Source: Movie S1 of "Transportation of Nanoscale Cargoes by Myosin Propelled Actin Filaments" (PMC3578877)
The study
The authors use in vitro motility assays with purified rabbit muscle proteins, no cells. Actin filaments lie on a glass surface coated with heavy meromyosin (HMM, a myosin II motor fragment) and ATP is supplied. They test how cargoes of different size, number and attachment mode affect filament motility.

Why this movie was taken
It is from the streptavidin cargo experiments, at the low streptavidin dose. Filaments with about 4 biotins per actin were bound to HMM, then incubated for 1 min with 1 nM TRITC-streptavidin and rinsed; the text indicates no free biotin was added. Filaments also carry Alexa-488 phalloidin. It is a single greyscale fluorescence view: first the TRITC filter (streptavidin), then at roughly 7–13 s the FITC filter (whole filaments), then TRITC again. HMM is not labelled. Frame rate 5 per second, shown in real time; no printed clock. Field 85×85 µm; scale bar 10 µm.

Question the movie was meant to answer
How do actin filaments carrying a low load of streptavidin behave on the HMM surface, in movement and in shape?

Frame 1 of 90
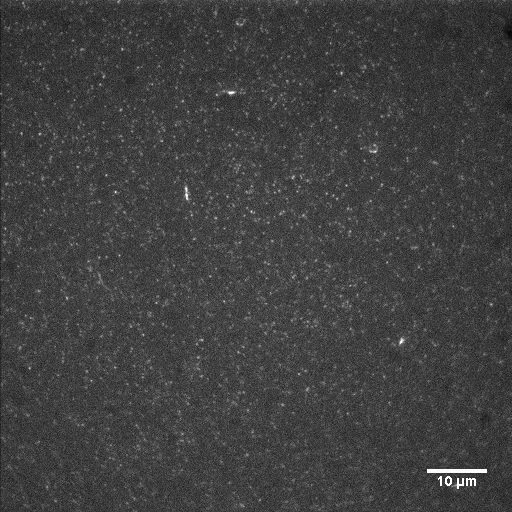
HMM heads on the glass bind actin filaments, hydrolyse ATP and swing through power strokes. Because each filament is polar, the many strokes add up to directed sliding, with the pointed end leading. In standard assays, rabbit fast-muscle HMM moves bare filaments at several µm per second. Here the actin carries about four biotins per subunit, and streptavidin has four biotin sites. One streptavidin can therefore ride as a passive cargo or, with no free biotin to fill its spare sites, bridge two filaments or two parts of one filament. The experiment asks whether a light load leaves sliding and shape intact, or whether cross-linking slows, bundles or bends the filaments.

This view reports TRITC-streptavidin only, so actin with little cargo is nearly invisible. The label is concentrated on a few objects: short, bright rods about 1–2.5 µm long and a couple of tiny hooks or rings about 1.5 µm across. The rods are probably heavily loaded filament segments or small bundles, and the rings may be filaments tightly curled and held by streptavidin bridges. The many faint specks are probably streptavidin stuck to the surface, though some may sit sparsely along unseen filaments. One frame cannot show which of these are sliding.

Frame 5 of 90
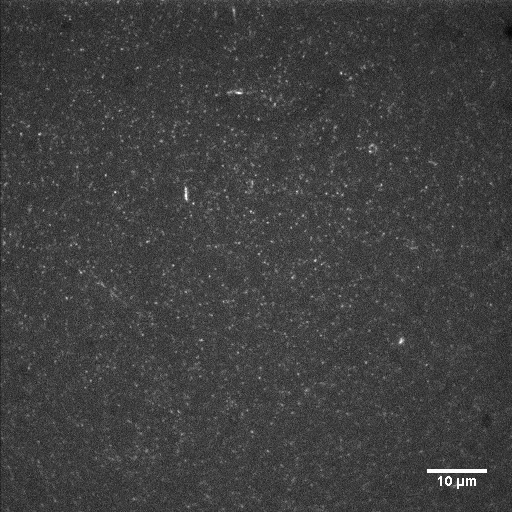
HMM is sliding several streptavidin-carrying filaments at different speeds, while other loaded pieces are stalled. The faint, dotted filament left of centre advances about 3.3 µm along its own axis in 0.8 s, or about 4 µm/s, so sparse cargo can ride on otherwise barely visible actin. The small hook near the upper edge straightens into a streak that slides off at roughly 2–3 µm/s, so its bend was a passing turn; this weakens my earlier idea that streptavidin bridges held it curled. A short labelled filament near the right edge moves about 2 µm, and a fainter one below the hook slides toward the upper edge by 2–3 µm.

The brightest patch on the rod advances about 1.2 µm along the rod's axis, so this actin slides more slowly.

The two brightest short pieces stay put, perhaps because streptavidin bridges them to each other or to the surface, or because damaged HMM heads hold them. The closed ring also stays in place, but its bright patches shift clockwise from frame to frame. It is probably circling, though five noisy frames cannot settle this.

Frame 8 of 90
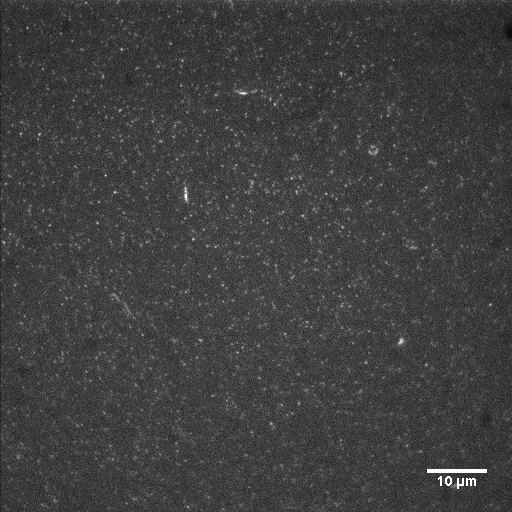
HMM carries differently loaded actin at different speeds. The faint filament left of centre slides fastest: it advances about 3 µm along its own axis in 0.6 s, or 4–5 µm/s. That is the several-µm-per-second range expected of fast-muscle HMM, so a few streptavidins clearly do not stop this filament, although only an unloaded control could show whether they slow it. The labelled filament near the right edge also keeps sliding, at about 3–4 µm/s.

The densely labelled rod moves only about 1 µm (1–2 µm/s) and bows slightly. Streptavidin bridges may hold it back, or bulky cargo may keep some heads from binding, but one filament cannot tell these apart. The streak at the upper edge moves out of view at roughly 2–3 µm/s, supporting directed sliding.

The two brightest short pieces remain stalled. The small ring stays in place and tightly curled, with its bright patches again turning clockwise, as expected if HMM drives the closed actin round in a circle.

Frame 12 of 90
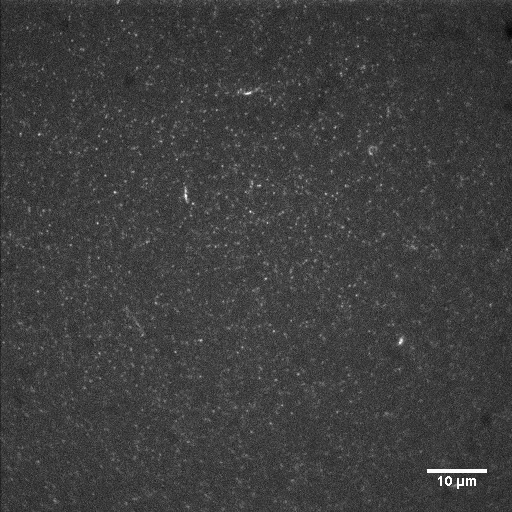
HMM keeps sliding the sparsely loaded filament left of centre at a steady 4 µm/s or so: it advances about 3.3 µm in 0.8 s. It now lies straighter, and its path steepens slightly. Flexible actin often does this, because the leading tip fluctuates before the next head captures it. The labelled filament near the right edge slides out of the field at about 3 µm/s.

The densely labelled rod behaves differently. It creeps about 0.6 µm and then stops in the second half of the interval, while its front half curves gently. An arrest with continued bending suggests that part of it has been caught, but whether by streptavidin or by non-cycling heads is a guess.

The two brightest short pieces make no net progress, although the lower one changes outline slightly, as if wobbling about a fixed point. The ring stays in place while its uneven label turns clockwise by about an eighth of a turn per frame. This is circling: HMM slides the curled actin along its own closed track.

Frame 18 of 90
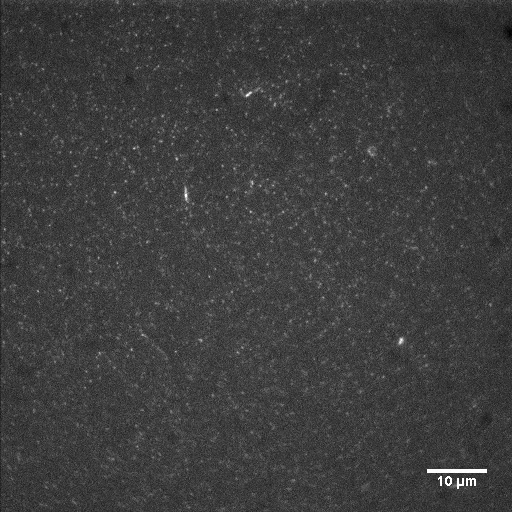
HMM keeps driving the sparsely loaded filament left of centre without a visible stop, at about 4–5 µm/s: both ends advance roughly 5 µm in 1.2 s. Its rear now lies about where its front was at the start, so the body follows the path laid down by its leading tip. That path now bends to a shallower angle, while filament length stays near 5–6 µm. Its light load therefore neither stalls nor coils it; each segment is probably handed on to neighbouring heads.

The densely labelled rod makes almost no net progress: its brightest section shifts by only about 0.2 µm, and its left end swings and straightens by about 1 µm. Streptavidin bridges or faulty heads may now hold part of the rod while the remainder pivots.

The two brightest short pieces remain stalled. The ring keeps its place, and its softening rim still tends to turn clockwise, so circling probably continues.

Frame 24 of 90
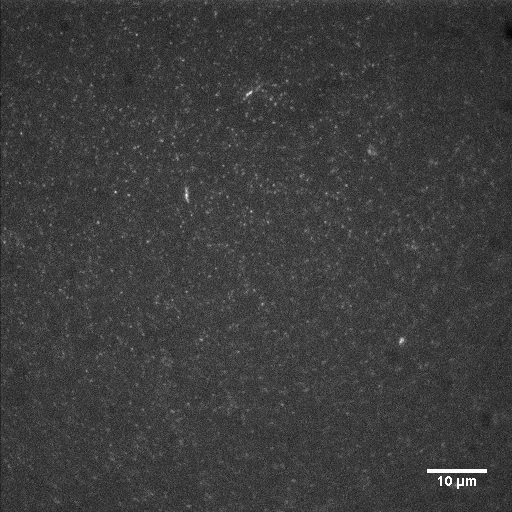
HMM drives the sparsely loaded filament into a tight curl. Its leading part turns sharply within the first few tenths of a second. The rear then keeps following in at roughly 3–4 µm/s, until the 5–6 µm filament is gathered into a rounded patch less than 2 µm across. Motors that go on pushing while the tip is checked or diverted would produce this. The tip may have met a non-cycling head, been held to the glass, or been linked to the filament's own flank by streptavidin. The movie does not show which, because the cause is not labelled. Light loading therefore allows sliding, but does not protect a filament from being trapped.

The rod near the top holds its brightest section in place, with only a slight tilt at its left end. A local hold, either streptavidin bridging or heads that grip without cycling, fits better than simple drag.

The two brightest short pieces stay stalled. Softening focus blurs the ring near the rod, so its turning is hard to follow here.

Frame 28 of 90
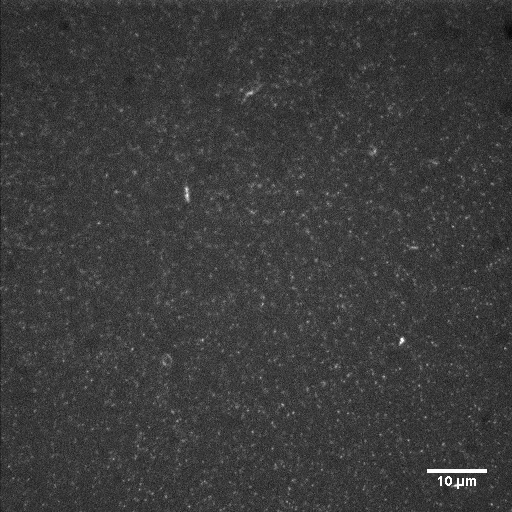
HMM completes the curl of the lightly loaded filament and begins driving it round. Its bright rear end joins the patch, and the lower-left actin resolves as a closed ring at the end of the filament's path. Within the last 0.4 s a bright streptavidin spot moves anticlockwise round the rim, from upper left to lower left. The ring right of the rod also turns, clockwise, so the two loops have opposite handedness, and stage drift cannot explain both.

Both rims are only about 1.5 µm across. Actin has a persistence length of up to about 17 µm [PMC12056559], so thermal bending alone would rarely close such a small circle. HMM pushing against a blocked tip, or streptavidin linking the tip to the filament's own flank, is more likely.

HMM produces no net displacement of the rod's bright middle, which stays fixed with dimmer ends on either side, and both brightest short pieces remain held. A local restraint, streptavidin bridging or non-cycling heads, still fits, though neither is seen directly.

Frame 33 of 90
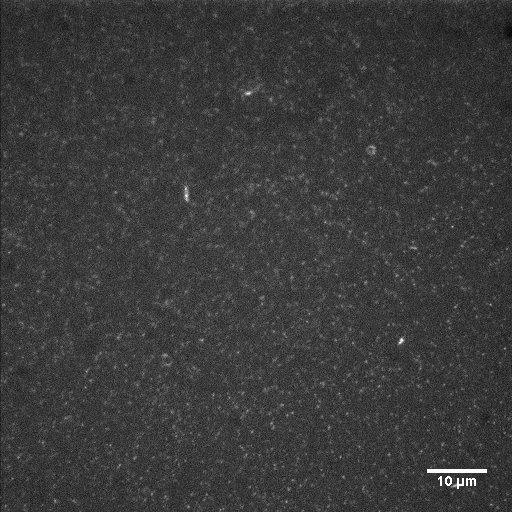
HMM drives both curled filaments round their own closed tracks while the densely loaded straight pieces stay held. On the lower-left ring, a bright streptavidin spot travels anticlockwise from the lower-left rim, along the bottom, up the right side and over the top: about 250° in 1 s. The label on the ring right of the rod turns clockwise by about 45° per frame. Each loop therefore completes a turn in about 1.5 s.

On rims 3.5–5 µm around, that is roughly 2–3 µm/s, somewhat slower than the same filament when it slid straight at 4–5 µm/s. Tight bending may hinder the heads, or a contact between the filament's ends may add drag. These loops are thus traps for transport, but not arrested actin: heads and ATP remain active under them.

The rod's bright section stays within about 0.4 µm of its place, and both brightest short pieces remain stalled. Persistent restraint still fits, probably by streptavidin bridges or non-cycling heads; the TRITC signal cannot distinguish them.

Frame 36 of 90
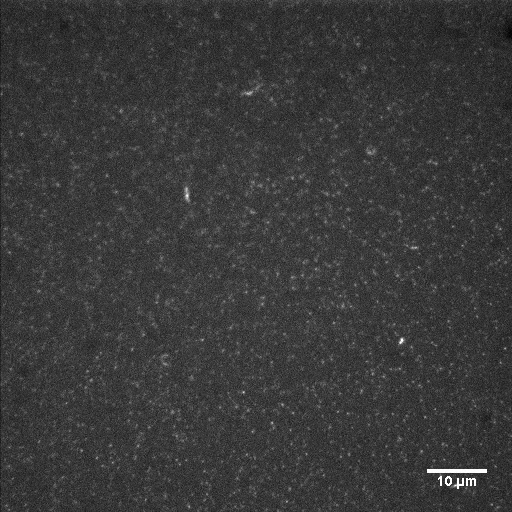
HMM still produces no net sliding in the densely loaded straight actin over this 0.6 s. Both brightest short pieces hold their position and orientation, so their stall has now lasted about 7 s, since the movie began. Such steady arrest argues against slow drag and for lasting attachment, probably through streptavidin bridges or heads that grip without cycling.

The rod near the top also keeps its middle in place, but its left end shows about 1 µm further out and the whole rod looks gently kinked. A restrained filament can still flex at its ends, although a small focus shift could also bring that faint end into view.

Both small rings stay where they were. On the lower-left one, the bright spot passes from the top rim down the left side, roughly a third of a turn anticlockwise, so HMM is still driving this lightly loaded filament round its loop. The contrast is informative: the same surface moves actin in the loop while holding the denser pieces nearby.

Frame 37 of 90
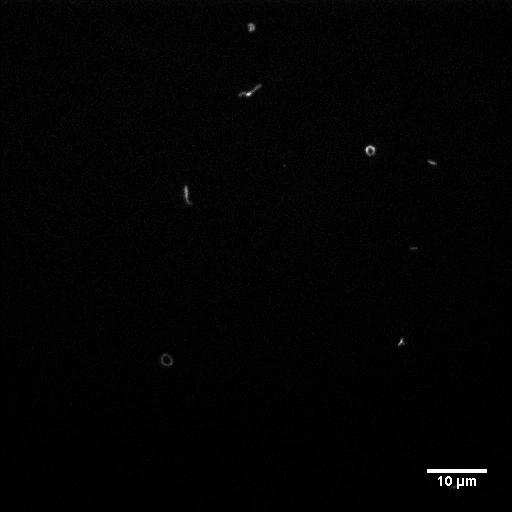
The switch from TRITC to FITC shows whole actin filaments, so the sudden change reflects the label, not HMM activity. Both rings are complete circles: the lower-left rim is about 5 µm around, and the one near the fragments about 3.5 µm. The earlier gaps were uneven streptavidin labelling. The lower-left circumference nearly matches the 5–6 µm filament seen curling there, so it is probably that single filament. The smaller ring holds about 2.5 times as much label and is thicker on one side, which suggests overlapping turns or more than one filament.

The rod is a kinked filament or small bundle about 4 µm long, brightest at its kink. One stalled piece has a bent tail, while the lower one is three-pointed. The rod and bent piece carry two to three times more label per micrometre than the lower-left ring, as small bundles joined by streptavidin would.

The specks vanish, so most are streptavidin on the surface. Actin here is sparse, and nearly every piece already showed TRITC, only weakly in a compact one near the top edge. It lies close to where a faint filament slid in during the first second, and may be that filament.

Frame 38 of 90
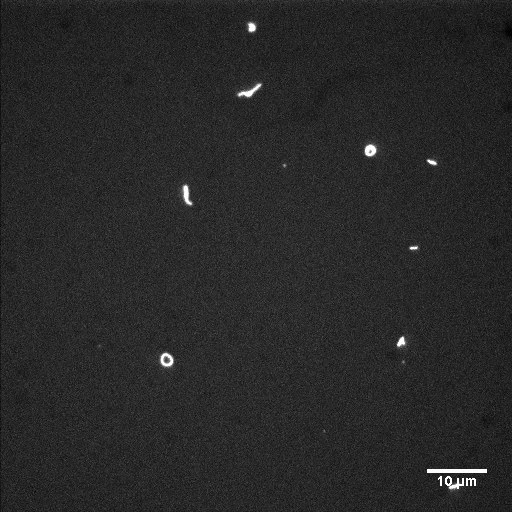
HMM carries no straight actin along the surface during this 0.2 s. The sparse filament's earlier 4–5 µm/s would move a free filament almost 1 µm, yet the kinked rod, the bent piece, the three-pointed piece and both short fragments beside the rings all stay within about 0.2 µm. They also keep their shapes, so lasting attachment still fits, although the interval is too short to exclude slow creep.

The actin is not gaining label: the FITC exposure is simply fuller after the filter change. That better tests how much actin was hidden, and adds only a few dim specks, probably tiny fragments, and a clearer short piece at the lower-right edge. No long, straight filament appears, as expected if the fast one is now the lower-left loop.

Both rings are closed with no free end visible. An evenly labelled circle can turn without looking different, so this view of the lower-left ring neither supports nor weakens the circling that streptavidin spots showed. The signal is near saturation, so thickness cannot separate single filaments from bundles.

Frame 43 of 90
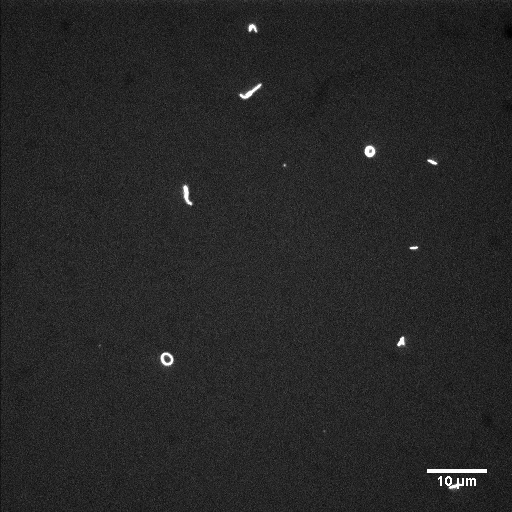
HMM is still driving this actin, but the force now bends held filaments instead of moving them along. The compact piece near the top edge changes most: within 1 s it opens from a blob through a tiny loop and a wavy form into an arch about 1.4 µm across, while one of its ends stays fixed to within about 0.2 µm. Changes this tight and fast in stiff, phalloidin-bound actin suggest active pushing against a hold at that end, probably a streptavidin bridge or non-cycling heads. Because this piece showed little TRITC, few streptavidins, or faulty heads alone, may be enough.

The kinked rod behaves similarly. Its right end stays fixed while its left arm shortens and tips upward before settling back, and the kink moves about 0.8 µm toward the free end, with total length near 4 µm. Buckling about a hold fits both this and the earlier halt.

The bent and three-pointed pieces and short fragments keep their places. In the ring near the fragments, the thicker side moves clockwise through roughly three-quarters of a turn, so circling continues under FITC.

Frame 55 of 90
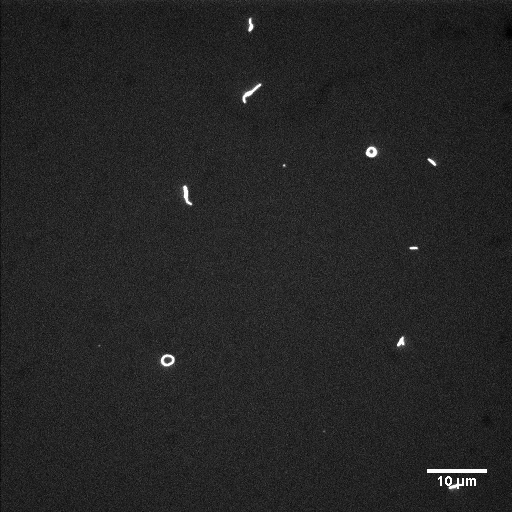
HMM keeps working on restrained actin, and over these 2.4 s the force swings and reshapes filaments without carrying any of them away. The kinked rod's right arm stays put while its left end, about 1–1.5 µm long, sweeps steadily in one direction from pointing outward to pointing down, roughly a right angle, mostly in the first 1.6 s, and then curls slightly. This favours pivoting about a hold near the kink. The one-way sweep suggests successive heads pulling the end along, though thermal swinging of a loose end remains possible.

The compact piece near the top unfolds from an arch through a hook into a short, nearly straight form about 2 µm long. The same end stays fixed throughout, so the hold is at one end, and its tight bend was not locked by a permanent bridge.

The ring near the fragments keeps circling: its thicker side turns clockwise about 1.7 times, or once per 1.4 s. The lower-left ring stays closed, but its long axis turns from steep to nearly level after a rounder phase, which probably reflects uneven motor force. One short fragment also tilts, while the bent and three-pointed pieces remain firmly held.

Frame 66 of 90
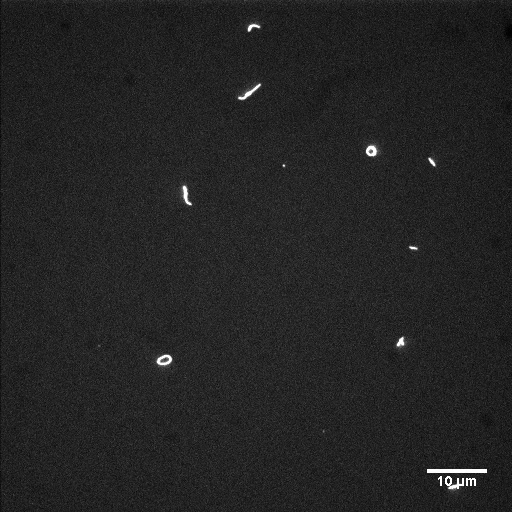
HMM keeps bending pinned actin back and forth, without transporting it. The compact piece near the top edge folds from nearly straight into a blob, passes through a small hook and a wavy form, and reopens as an arch in 2.2 s, always about the same fixed end. That closely repeats its earlier sequence, with a repeat time of about 4 s. In other gliding assays, filaments pinned at one end by defects or inactive motors spiral, swirl or beat as motors push the rest until it buckles [PMC12056559]. A similar cycle is probable here, though its polarity and hold are unseen.

The kinked rod's left end swings back from pointing down to pointing outward, so the earlier one-way sweep was part of a back-and-forth motion. It too repeats in about 4 s, which favours motor-driven beating over random thermal swinging.

The ring near the fragments goes on circling clockwise, a turn in about 1.3 s. The lower-left ring first rounds, then within about 1 s stretches to roughly 2.5 × 1.6 µm and its centre shifts about 0.5 µm. Uneven motor pulling, or a catch at one point on its rim, could deform it without opening it. The bent and three-pointed pieces stay held, and the short fragments only tilt slightly.

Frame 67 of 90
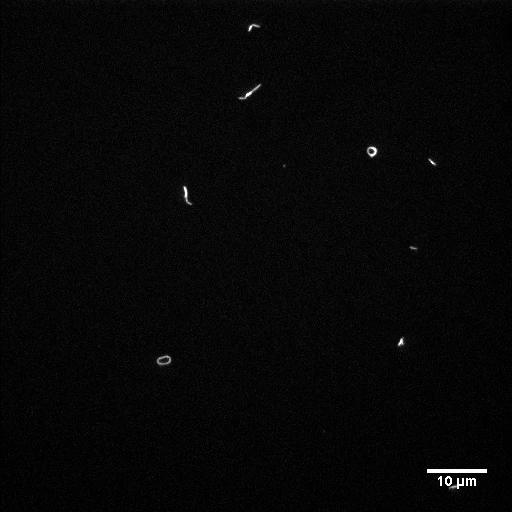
HMM moves no straight actin appreciably in this 0.2 s: the rod, the bent and three-pointed pieces, both short fragments and both rings keep their positions to within about 0.2 µm. The general dimming is a partial FITC exposure at the filter change, not loss of actin, and the lower signal again shows differences in the amount of actin that saturation had hidden.

The lower-left ring has a thin, fairly even, dim rim, which fits the single curled filament, in a closed loop about 5 µm around. The ring near the fragments is brighter and uneven, with a small point at its lower rim, so it probably has overlapping turns or a protruding end. Its thick side now lies opposite to where it was in the first FITC view, as its circling would allow. The rod is brightest around its kink, and the bent piece has a bright upper shaft with a dimmer tail. Both patterns suggest locally overlapping or bundled filaments with single ends extending, as streptavidin cross-linking would produce, although overlap alone does not prove a bridge.

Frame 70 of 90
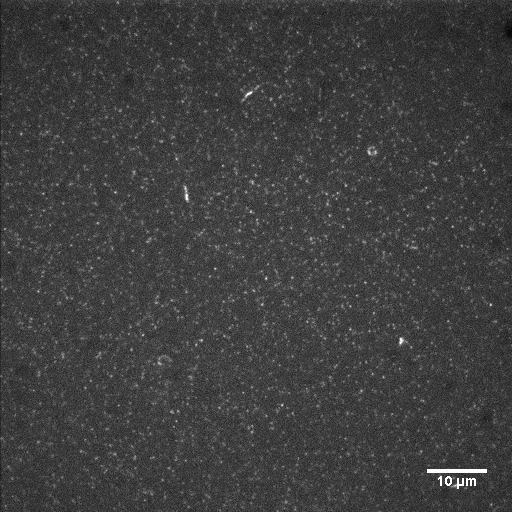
HMM still transports none of the straight pieces over 0.6 s, and the return to TRITC shows where streptavidin sits on the held actin. Cargo is concentrated where actin was thickest: around the rod's kink, along the bent piece's upper shaft, and in the three-pointed piece. The rod's right arm is only faintly labelled, and the bent piece's tail is lost in the speckle. This match supports streptavidin bridging filaments into small bundles with single ends protruding, although overlapping filaments would also carry more cargo without being bridged.

The compact piece near the top edge carries a weak TRITC signal close to its fixed end, so dense cargo is not needed to pin a filament. A few streptavidins or non-cycling heads could hold it.

The ring near the fragments carries patchy cargo around its rim. The lower-left ring shows an upper arc ending in one bright spot at its lower left, so streptavidin is uneven on this loop. A spot like this could be a clasp joining the ends, or simply a better-loaded stretch. The rod's left end points more downward, consistent with continued swinging.

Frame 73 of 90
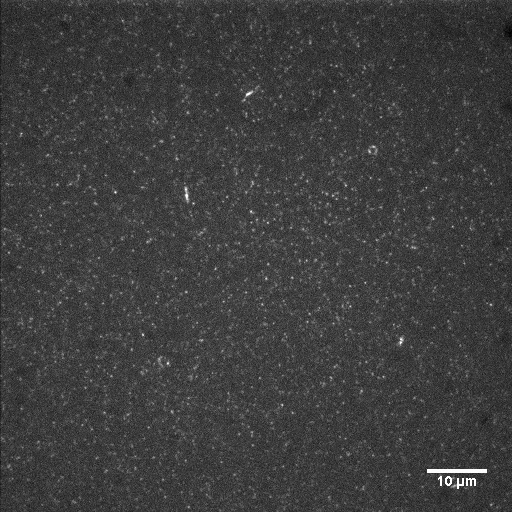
HMM transports none of the held straight actin over this 0.6 s. The bent piece and the rod's bright kink keep their positions, and the three-pointed piece changes outline only slightly, so the restraint persists after about 14 s of movie. The rod's faint right arm is harder to follow beyond the kink, but its label is too weak to show whether that arm bent or shortened.

The lower-left ring gives the most informative change. Its bright streptavidin spot travels from the lower left along the bottom to the right, about 1.4 µm in 0.4 s or roughly 3–4 µm/s, while the fainter label shifts from the upper to the left rim. Both move anticlockwise, so HMM is still driving this loop round. The spot then stays put for the last 0.2 s, as if that part of the filament had been checked. The ring near the fragments keeps turning clockwise by about 40° per frame, so its motors have not slowed.

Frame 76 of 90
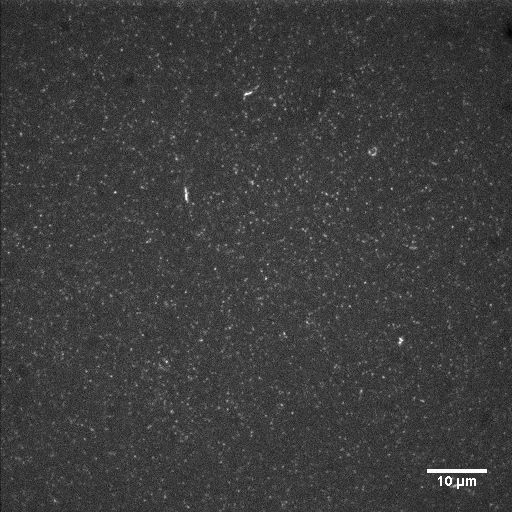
HMM still bends the rod near the top without carrying it off. The rod's streptavidin-rich section swings from steep to shallow, by roughly 15–20°, mostly about halfway through this 0.6 s, and then keeps the new angle. Its right arm still points outward and upward, so the kink is sharper, and the left tip remains turned down. Even the heavily loaded stretch can therefore pivot by a few tenths of a micrometre, which suggests a local hold rather than attachment along its whole length. Motor pulling or thermal swinging could drive this.

The bent and three-pointed pieces remain held. On the lower-left ring, the bright spot now stays within about 0.4 µm for 0.6 s, although free circling would have carried it nearly halfway round. The fainter label still creeps from the left rim toward the lower left. Part of this filament has therefore been caught while the rest is pushed on, by an unseen hold such as a non-cycling head or a streptavidin contact. The other ring shows no such check: its label keeps turning clockwise at about 45° per frame.

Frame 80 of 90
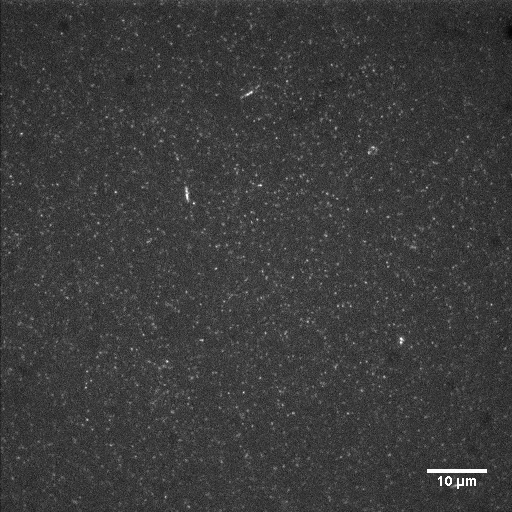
HMM is still reshaping the rod near the top without transporting it: over 0.8 s its kink disappears. The left tip, turned down at the start, swings outward into line with the streptavidin-rich section, which steepens again. By the end, the actin is nearly straight and about 3.5 µm long, with its middle within a few tenths of a micrometre of where it was. The kink was therefore not a bend locked by streptavidin bridges. Bending probably built up as heads pushed actin against a hold, then relaxed through filament stiffness when that push or a temporary attachment was lost. The outward swing comes about 4 s after the last one, so it may belong to the same beating.

The bent and three-pointed pieces remain held. The ring near the fragments stays closed and circles clockwise at about 45° per frame. At the lower-left ring the bright spot is still stalled, while fainter label lies beneath it, so the loop has lost its round shape. No speck occupied that site earlier, so the spot is probably on the held filament rather than on the glass.

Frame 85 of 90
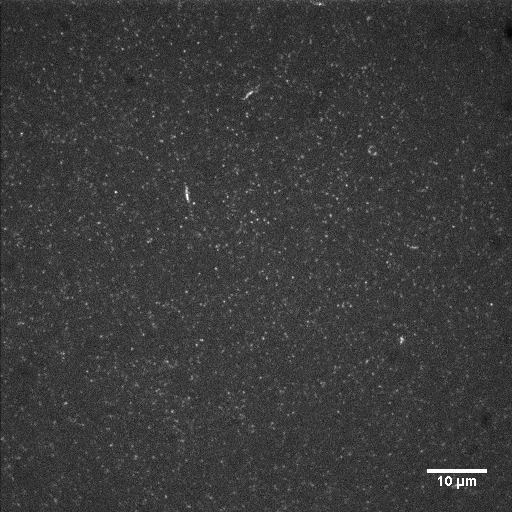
HMM can still slide streptavidin-carrying actin this late in the movie. A short TRITC-bright streak enters across the upper border about 0.4 s into this 1 s interval, then turns to run along the border, advancing about 1.5 µm at roughly 3 µm/s. It is probably a filament entering from outside the field, although the border cuts it off, so its length and speed are rough. ATP and working heads therefore remain available, and the arrest elsewhere is local to individual pieces.

The ring near the fragments says the same: it stays in place and its label keeps turning clockwise at about 40° per frame. The lower-left loop is the opposite case, since its bright spot remains stalled, although fainter label has shifted to its right side.

The rod near the top stays straight at first, then its streptavidin-rich section steepens, and by the end it lies in a shallow S with its middle still held. Its recent straightening was therefore temporary; renewed pushing against a hold would bend it this way, as could thermal flexing. The bent and three-pointed pieces remain held.

